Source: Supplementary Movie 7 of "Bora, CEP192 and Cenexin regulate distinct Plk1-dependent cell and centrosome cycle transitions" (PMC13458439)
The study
The authors deplete proteins thought to activate the kinase Plk1 (Bora, Cep192, Cenexin) in human hTERT-RPE1 cells, a non-transformed line, and test what each does in the cell cycle and the centrosome cycle.

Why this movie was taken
It is the control for the S-phase timing experiments. The cells carry mRuby-PCNA tagged at its own gene and received a non-targeting control siRNA. PCNA is a nuclear DNA-replication protein; it gathers into spots at active replication forks, so its nuclear pattern is used to tell cell-cycle phases apart. For these experiments the medium also contained SiR-tubulin (microtubules) and SPY505-DNA (DNA). The paper gives no colour key for the movie: red in nuclei is probably mRuby-PCNA and green probably tubulin, but this is unsure. Single panel, 60x objective, one image every 10 min; the printed clock (h:min) runs from 00:00 to 04:30. Scale bar 5 µm. Neighbouring nuclei are partly in view.

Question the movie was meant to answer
In a control cell, how does the nuclear PCNA signal look over time, and how long does S phase last?

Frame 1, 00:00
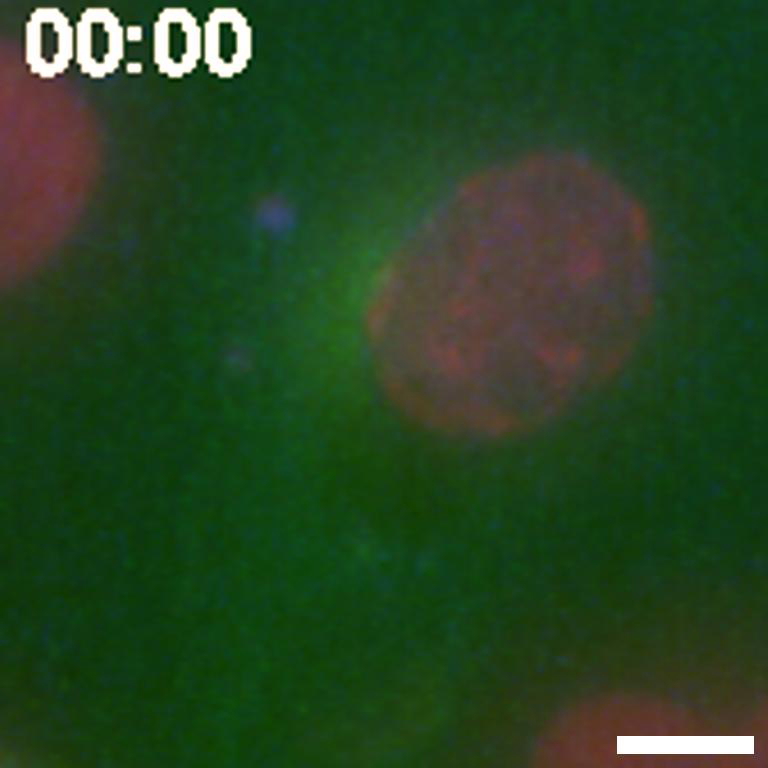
This non-transformed RPE1 cell is probably already well into S phase, copying its DNA once before dividing. PCNA is a ring-shaped clamp that encircles DNA and tethers polymerases at replication forks. Free PCNA spreads evenly through the nucleus, whereas clamps loaded at clustered forks appear as foci. In other mammalian cells, early S phase gives many fine foci throughout the euchromatin, mid S phase shifts replication to the nuclear rim and around nucleoli, and late S phase leaves a few large heterochromatic foci. When synthesis ends, PCNA unloads and the nucleus becomes smooth again.

Here the presumed mRuby-PCNA is enriched in patches along the nuclear edge and in several interior clusters, some bordering a dimmer area that is probably a nucleolus. That arrangement fits mid-to-late S phase, though one still frame cannot exclude another stage. The neighbouring nuclei look smoother, as expected outside S phase, but they are cut off and may be out of focus. Microtubules, if the tubulin assignment is right, are densest beside the nucleus, where the centrosome probably sits.

With Bora, Cep192 and Cenexin all intact, this control gives the normal timing of S phase. Its start seems to precede this frame, so what can be timed here is mainly the foci's change and loss.

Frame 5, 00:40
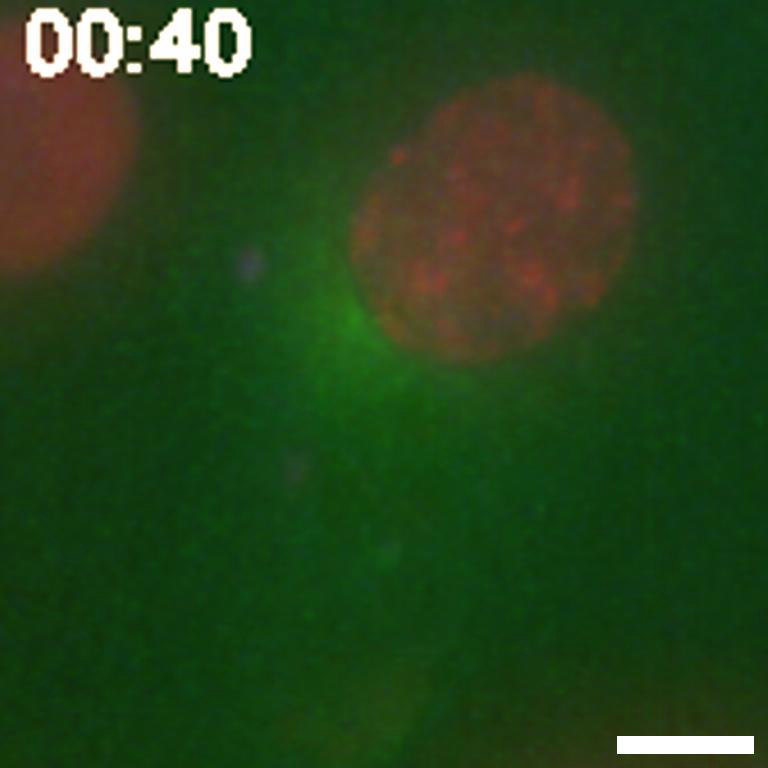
The cell is still replicating its DNA: the presumed mRuby-PCNA remains gathered in foci and shows no return to an even nuclear signal. The three main interior clusters keep roughly the same arrangement over 40 minutes, while spots between them and along the nuclear edge come and go, and by now more of them look small and distinct. In other mammalian cells, a replication focus lasts tens of minutes to about an hour, and PCNA is newly loaded at neighbouring domains as they fire, so stable territories with changing detail are expected. The pattern still fits mid-to-late S phase, but a small focus shift could also sharpen the spots, so I would not call this a stage transition.

The nucleus has moved nearly 3 µm without obvious rotation, while the presumed microtubule-dense centrosomal region has stayed close to its original place and now lies at a different part of the nuclear edge. Motor forces on the nucleus or cell migration probably cause this; it is not evidence of centrosome separation.

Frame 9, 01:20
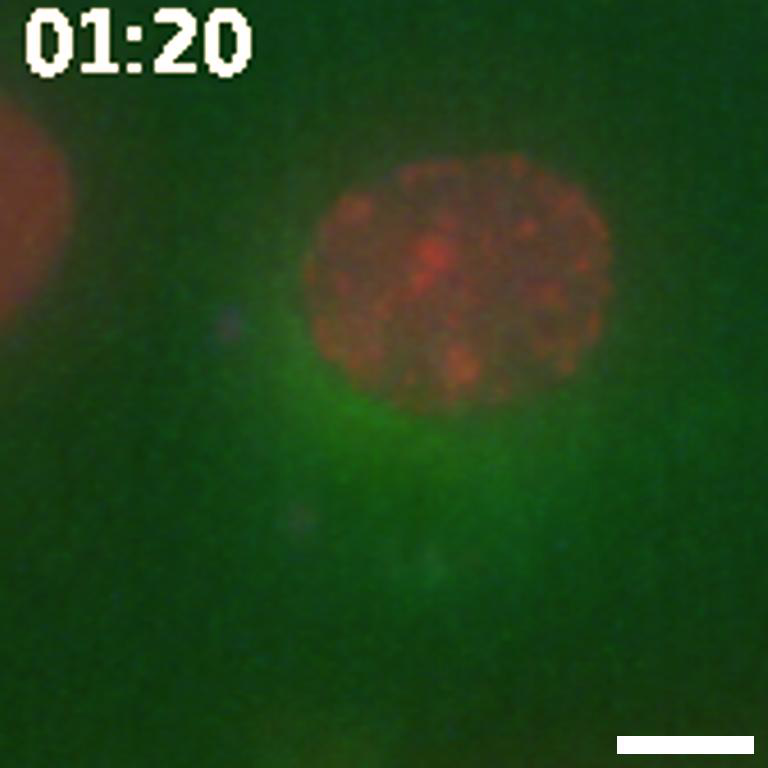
The cell is still in S phase and is probably moving further into its late-replicating chromatin. From about 01:00, one central cluster of presumed mRuby-PCNA brightens and becomes the largest. A second stays strong and becomes more compact, while a third, still visible at 01:10, has largely faded by 01:20. Small foci now line much of the nuclear edge. Local gain alongside local loss suggests that clamps load at newly firing domains and unload from finished ones, which a focus change alone would not readily explain. In other mammalian cells, rim and large interior foci mark heterochromatin replicating in mid-to-late S.

Between 01:10 and 01:20 the foci turn together by roughly 20°, so the nucleus rotates largely as a unit, probably through cytoskeletal forces. Much of its displacement is shared with the neighbouring nucleus, so field drift probably contributes. The presumed microtubule signal spreads along the nuclear edge, but defocus could cause this.

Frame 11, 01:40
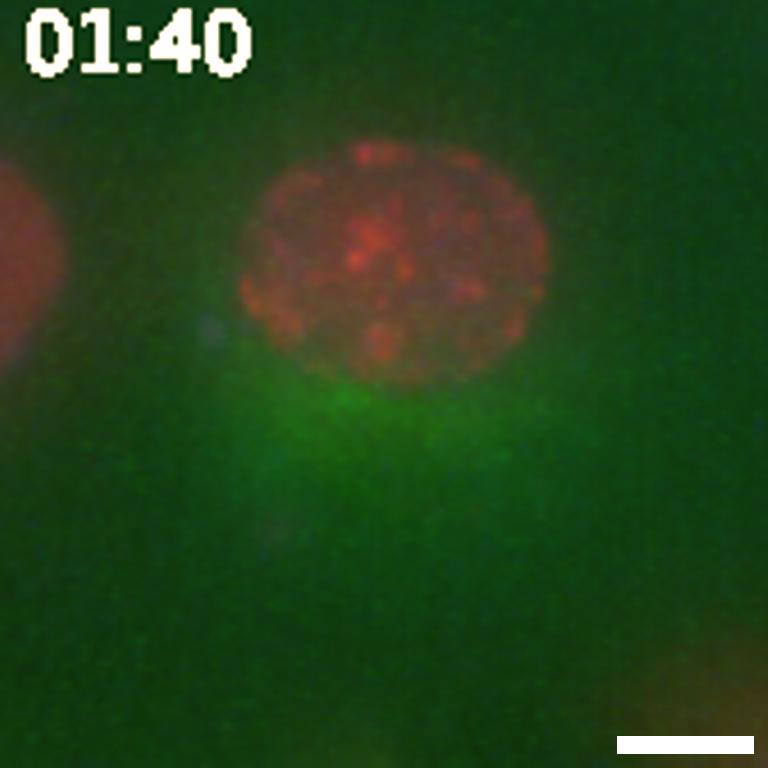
The cell is still in S phase, with its presumed mRuby-PCNA increasingly concentrated at the nuclear edge and in a few interior domains. One edge site, weak at 01:20, brightens through 01:30 and 01:40 into a short band, suggesting new clamp loading in peripheral chromatin. The dominant central cluster elongates at 01:30 and then resolves into several adjoining foci, while another large cluster persists. In other mammalian cells, replication spreads from active domains to neighbouring ones, which could explain this remodelling; a focal shift could also help separate the spots. The pattern supports continued mid-to-late S, with no smoothing that would mark completion.

The nucleus moves about 2 µm and turns slightly, mostly by 01:30, while its neighbour moves in a different direction. Shared drift therefore cannot explain this displacement; cytoskeletal forces or migration probably contribute. A small presumed tubulin-dense spot, perhaps the centrosome, becomes clearer beside the nucleus from 01:30, but one or two centrosomes cannot be distinguished.

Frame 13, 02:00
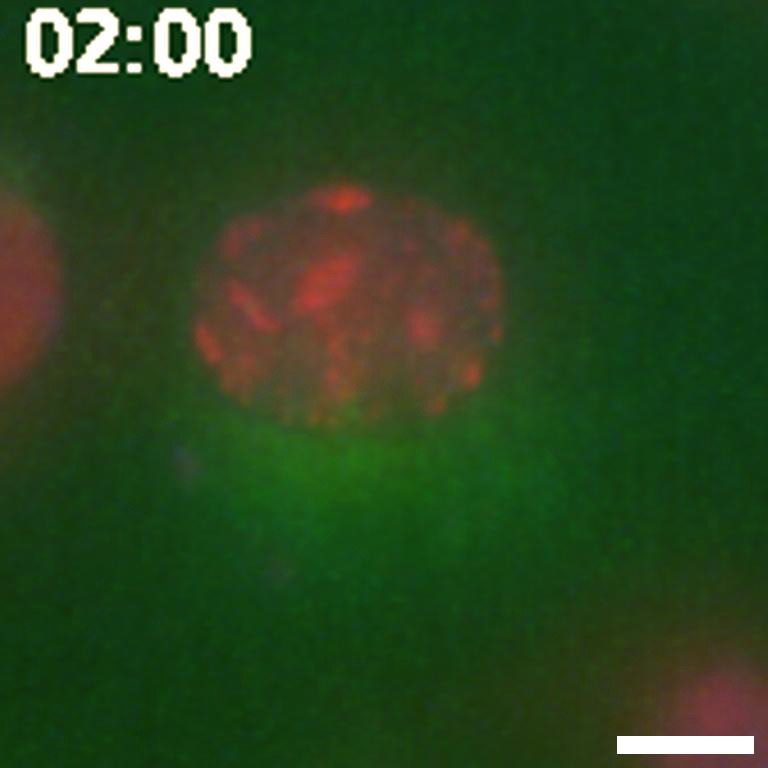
The cell is still in S phase and is now concentrating replication into fewer, larger domains, probably blocks of late-replicating heterochromatin. The central cluster of presumed mRuby-PCNA becomes compact by 01:50 and a single elongated body about 3 µm long by 02:00, so its earlier resolution into separate foci was not a lasting breakup and may have been partly focal. A streak between it and the nuclear edge, faint at 01:50, sharpens by 02:00, while the peripheral band thickens and brightens. The cluster near the microtubule-dense side becomes looser and weaker. Simultaneous gain and loss again favours clamps loading in some domains as others finish. RPE1 cells are female, and in other female cells the inactive X replicates as one large patch; either large body could be that, but nothing here identifies it.

Part of the nuclear displacement is shared with the neighbour. The presumed tubulin-dense spot is not distinct at 01:50, but a faint one lies right at the nuclear edge by 02:00; centrosome number remains unreadable.

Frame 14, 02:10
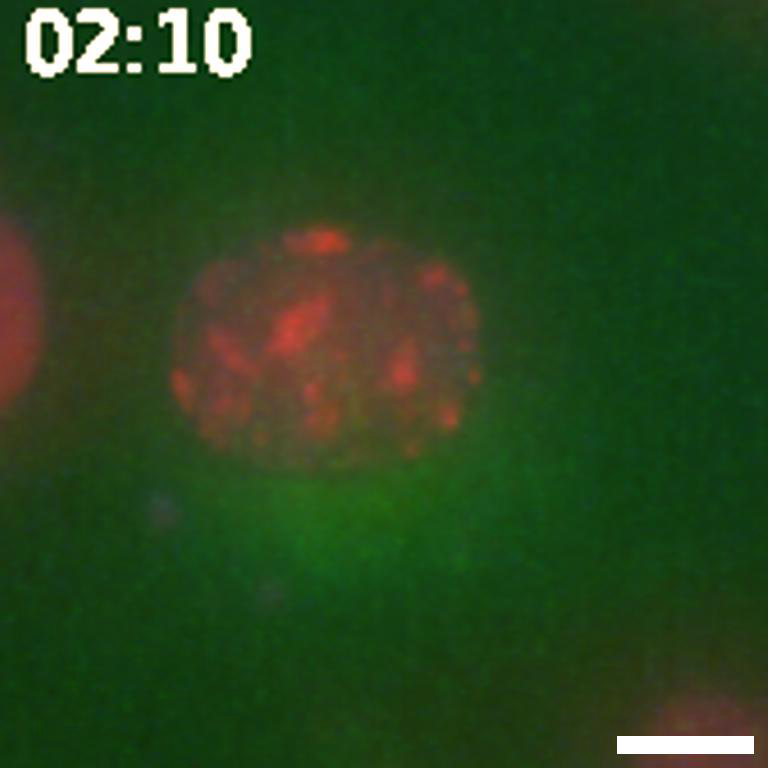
The cell is still in S phase and keeps replicating the same late domains. The elongated central body of presumed mRuby-PCNA, the peripheral band and most edge foci hold their relative positions over these 10 minutes. The central body staying in one piece supports a single large replicating domain, though it does not show whether this is the inactive X.

Elsewhere the balance shifts. A diffuse interior focus on the far side of the nucleus from the streak becomes brighter and more compact, and a few sites on the nearby edge stand out more. The streak itself weakens, and small foci along the edge facing the microtubule-dense region largely disappear. Clamps may be unloading at some domains while loading at others, but a slight change in focal plane could give the same mix of sharpening and fading, so one interval cannot settle it.

The nucleus shifts nearly 2 µm without clear rotation, and both neighbours move similarly, so this is mostly field drift.

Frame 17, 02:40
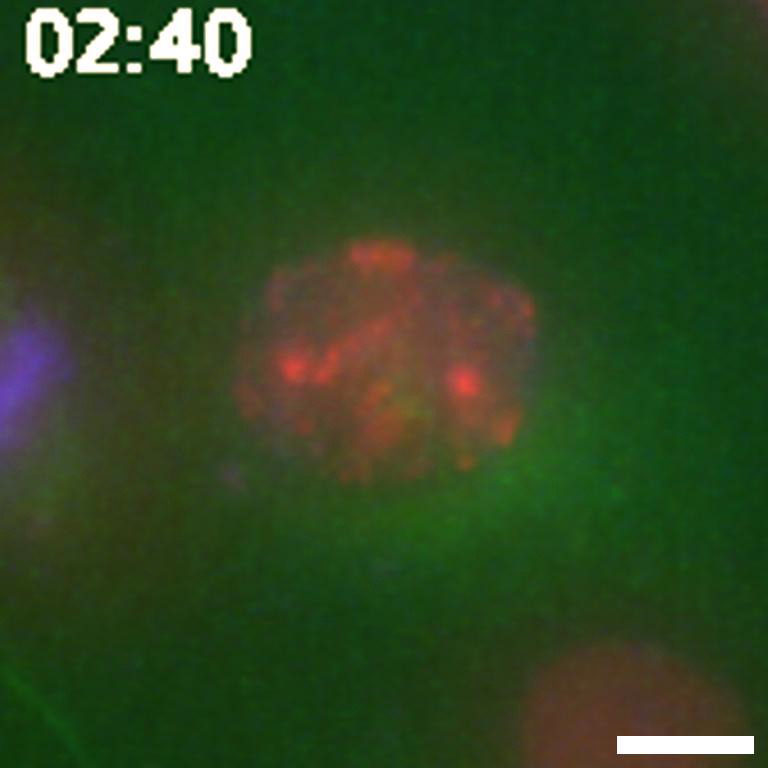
The cell remains in S phase and is probably moving between late-replicating domains. The presumed mRuby-PCNA in the large central body thins and dims into a streak by 02:40, suggesting that many clamps have unloaded there. The neighbouring streak gathers into a compact bright focus by 02:30, so its earlier weakening did not mark completion. The interior focus across the nucleus also becomes compact and brighter, while the peripheral band persists and several edge foci fade. Fewer strong sites fit late S, but replication is not finished.

One neighbour enters mitosis, providing an internal reference. Its smooth PCNA-filled nucleus shrinks and its DNA signal brightens at 02:20, as in condensation. By 02:30 the PCNA is dispersed and only separate chromatin pieces remain, and by 02:40 a dense chromosome bar stands at the field edge, probably at metaphase. Nuclear envelope breakdown would disperse free PCNA, so its earlier smoothness was probably G2, and the PCNA assignment gains support.

A presumed tubulin spot overlaps the replicating nucleus from 02:20 and lies about 2 µm from its centre at 02:30 and 02:40, perhaps a centrosome that has come to lie above or below it; centrosome number remains unclear.

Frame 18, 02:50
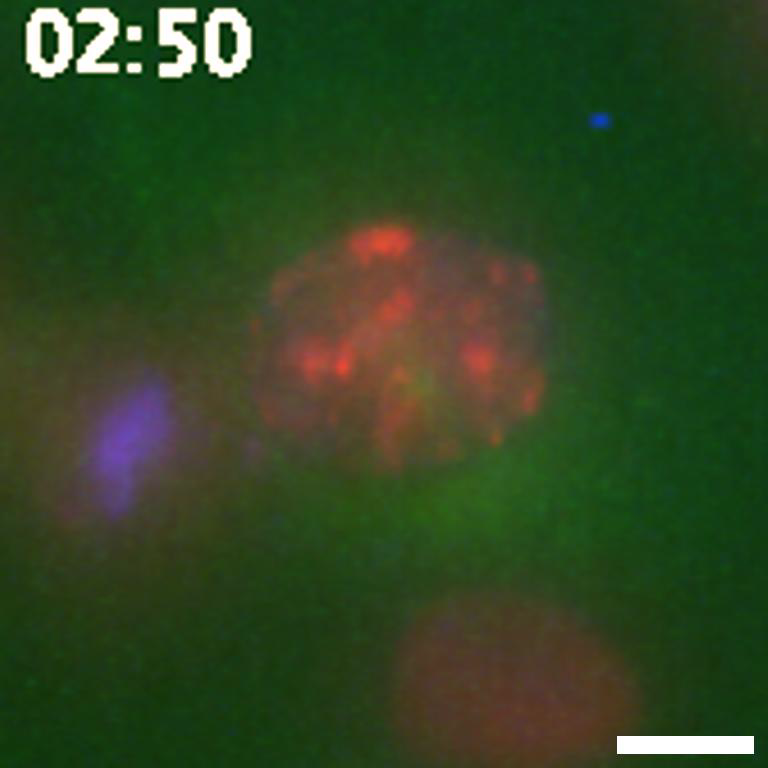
The cell is still in S phase, and replication keeps shifting among its remaining late domains. The presumed mRuby-PCNA brightens along the peripheral band, and the inner end of the dimmed central streak regains a small focus, so unloading there was only partial or a neighbouring stretch has since fired. The compact focus across the nucleus spreads and weakens, and in the pair near the opposite edge the brighter member dims while its partner strengthens. Some of this could be a focal shift, but there is still no overall smoothing.

The mitotic neighbour has probably entered anaphase, and the bar now in full view is probably one separated chromosome set. The bar has moved nearly 5 µm in 10 minutes at right angles to its own length, as a set travelling along the spindle axis would. It also carries only about half the DNA signal of the replicating nucleus, too little for a full metaphase plate; the sister set would be outside the field. A haze of presumed PCNA surrounds it, as expected after envelope breakdown. The smooth-nucleus neighbour moves nearly 4 µm the opposite way, so field drift does not explain either movement.

The faint presumed tubulin spot moves with the replicating nucleus, making a nearby centrosome more plausible.

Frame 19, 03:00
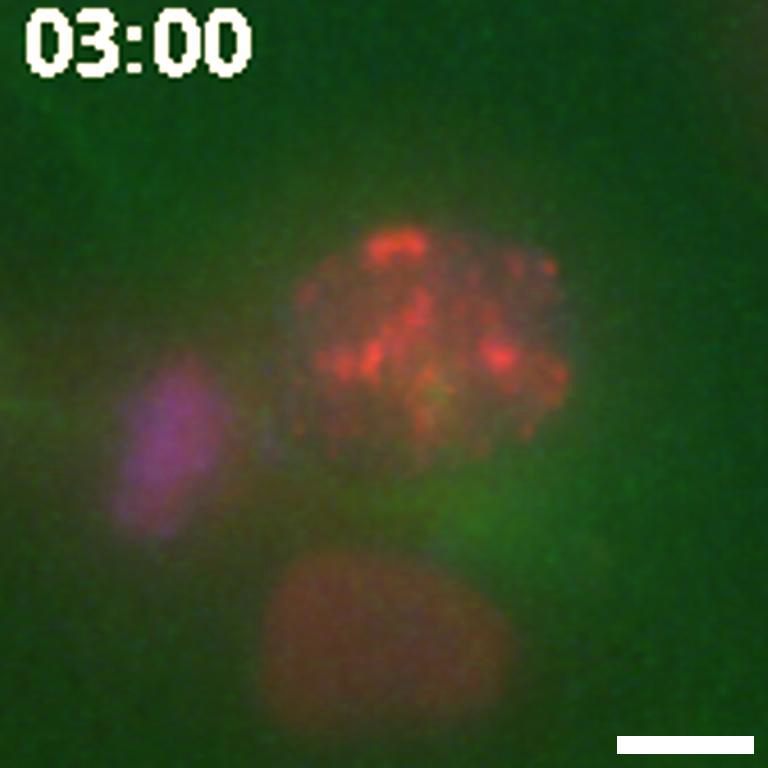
The neighbouring cell has probably reached telophase and is rebuilding a nucleus. Its chromosome set is broader and softer-edged, and presumed mRuby-PCNA is now concentrated on it: relative to DNA, the PCNA signal has more than doubled in 10 minutes. In other cells PCNA is re-imported when the nuclear envelope re-forms in telophase, as chromatin starts to decondense; a focal shift could broaden the set but would less easily explain the PCNA gain. Its total DNA signal is little changed, so no further separation took place in this interval. A faint tubulin streak at the field edge lies in line with the set's earlier movement, on the side away from the replicating nucleus, and could be midzone microtubules leading to the unseen sister.

The central cell is still in S phase. PCNA refills much of the dimmed central streak, now nearly joining a neighbouring focus, while the peripheral band persists and the compact focus across the nucleus brightens again. Replication continues in these late domains, without smoothing.

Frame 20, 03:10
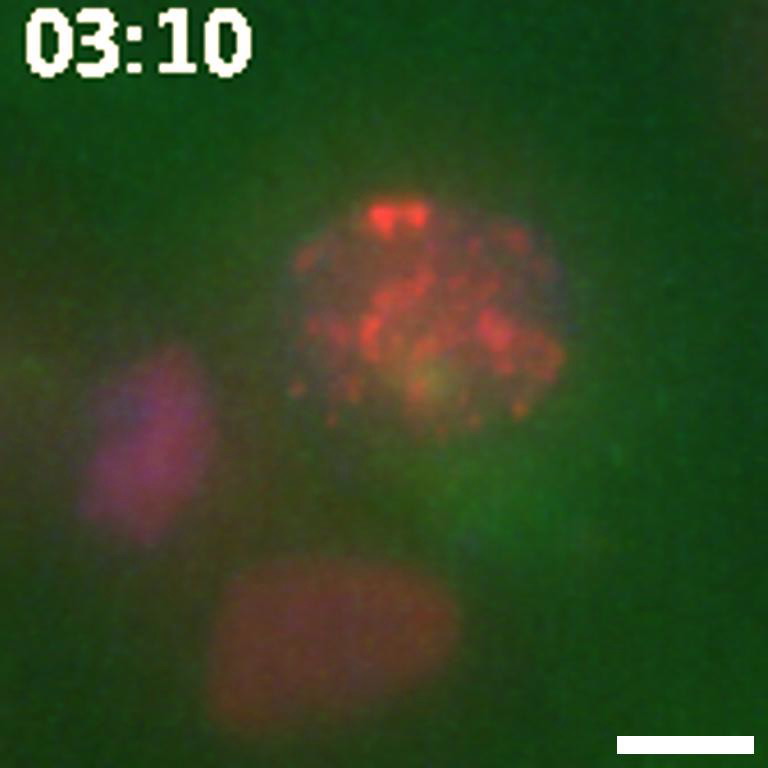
The neighbouring cell continues to rebuild its nucleus after mitosis. Its chromatin mass broadens from about 3.5 to 4.3 µm, while presumed mRuby-PCNA rises relative to the DNA signal, as expected when a new envelope imports PCNA and chromosomes decondense. A second step in the same direction strengthens the mitotic-exit reading, although no sister is in view. The faint tubulin streak at the field edge has shrunk to a small weak patch, which could be a narrowing midzone but is too faint to be sure.

The central cell is still in S phase. Its peripheral band now resolves into two bright foci, probably adjoining domains within one block of late-replicating chromatin. The central streak stays loaded with PCNA, but the compact focus across the nucleus spreads and dims again. Small foci reappear along the edge facing the microtubule-dense region. Because these sites have fluctuated repeatedly, perhaps partly with focus, they do not show a new stage; replication is simply unfinished.

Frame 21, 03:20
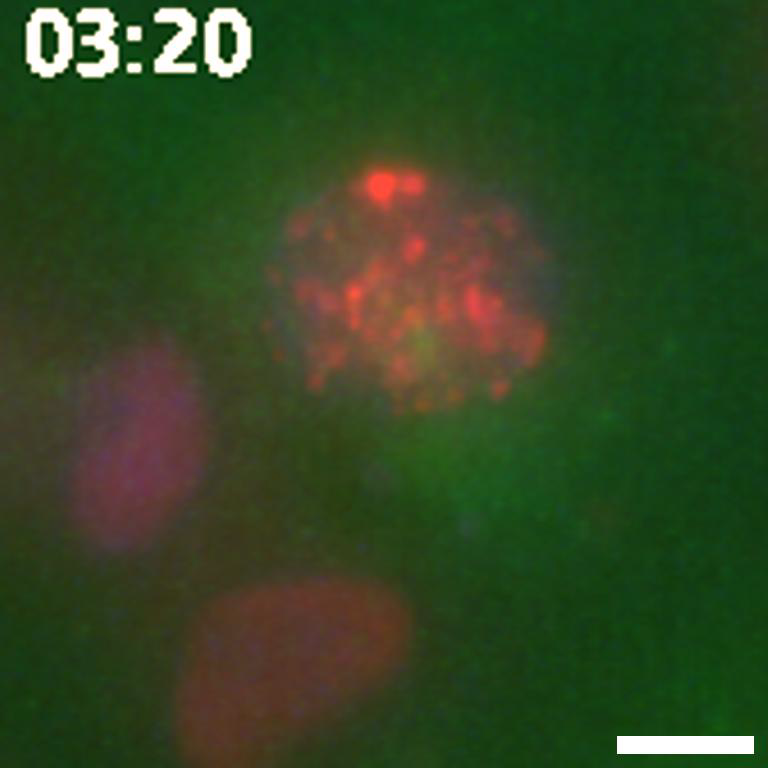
The central cell is still in S phase, and replication is probably breaking up within its late domains. The central streak, continuous at 03:10, now has a compact PCNA focus at its end nearest the peripheral band and a short chain of foci at the other, with a dimmer stretch between. Clamps may have unloaded from the middle while forks continue at both ends. In the peripheral pair, one focus becomes larger and rounder as its partner shrinks, so the two domains seem to progress separately. The cluster across the nucleus sharpens again; as it has fluctuated before, focus may contribute. Many small foci remain, so completion does not look imminent.

The post-mitotic neighbour's nucleus becomes slightly broader, more oval and more even, consistent with continuing decondensation and nuclear growth in early G1.

The faint presumed tubulin spot again moves with the replicating nucleus, supporting a centrosome lying above or below it.

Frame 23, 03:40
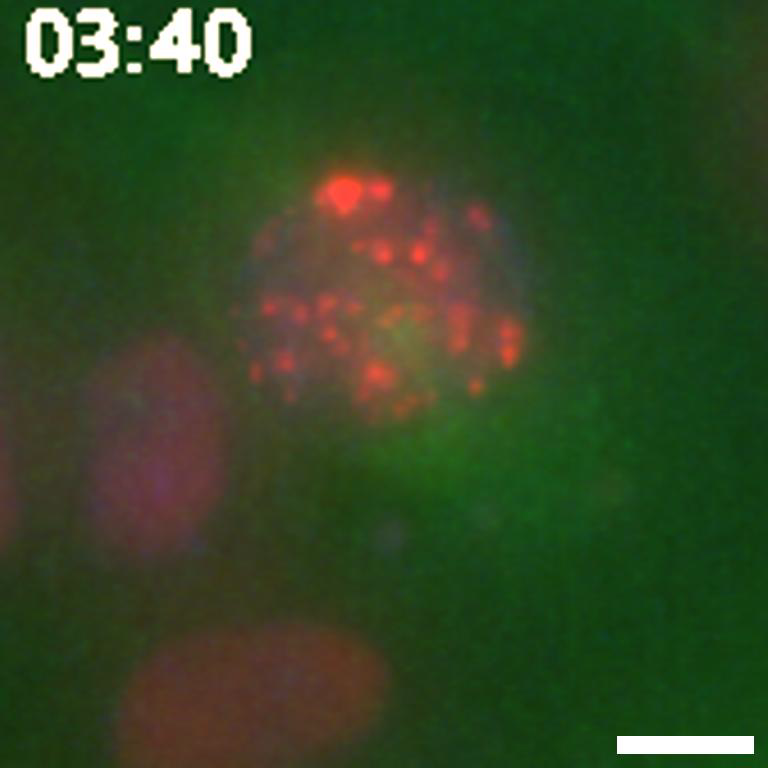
The central cell is probably moving deeper into late S phase, with replication confined to fewer, separate domains. The presumed mRuby-PCNA foci sharpen into compact spots over these 20 minutes, while the haze between them falls only slightly, by about 5%. The larger peripheral focus keeps growing, so clamps are probably still loading there. Near it, the single focus at the end of the former central streak is joined by a faint second one at 03:30, and by 03:40 the two are similarly bright. The chain at the streak's other end breaks into weaker spots, and the cluster across the nucleus shrinks. Better focus could sharpen the spots, but would less easily explain this mix of gain and loss. Synthesis is unfinished.

The post-mitotic neighbour's nucleus becomes larger and rounder, with dimmer, more even signal, as expected from early G1 decondensation, though defocus may contribute. A second nucleus now enters at the field edge just beyond it, possibly the missing sister, which would support the earlier anaphase reading.

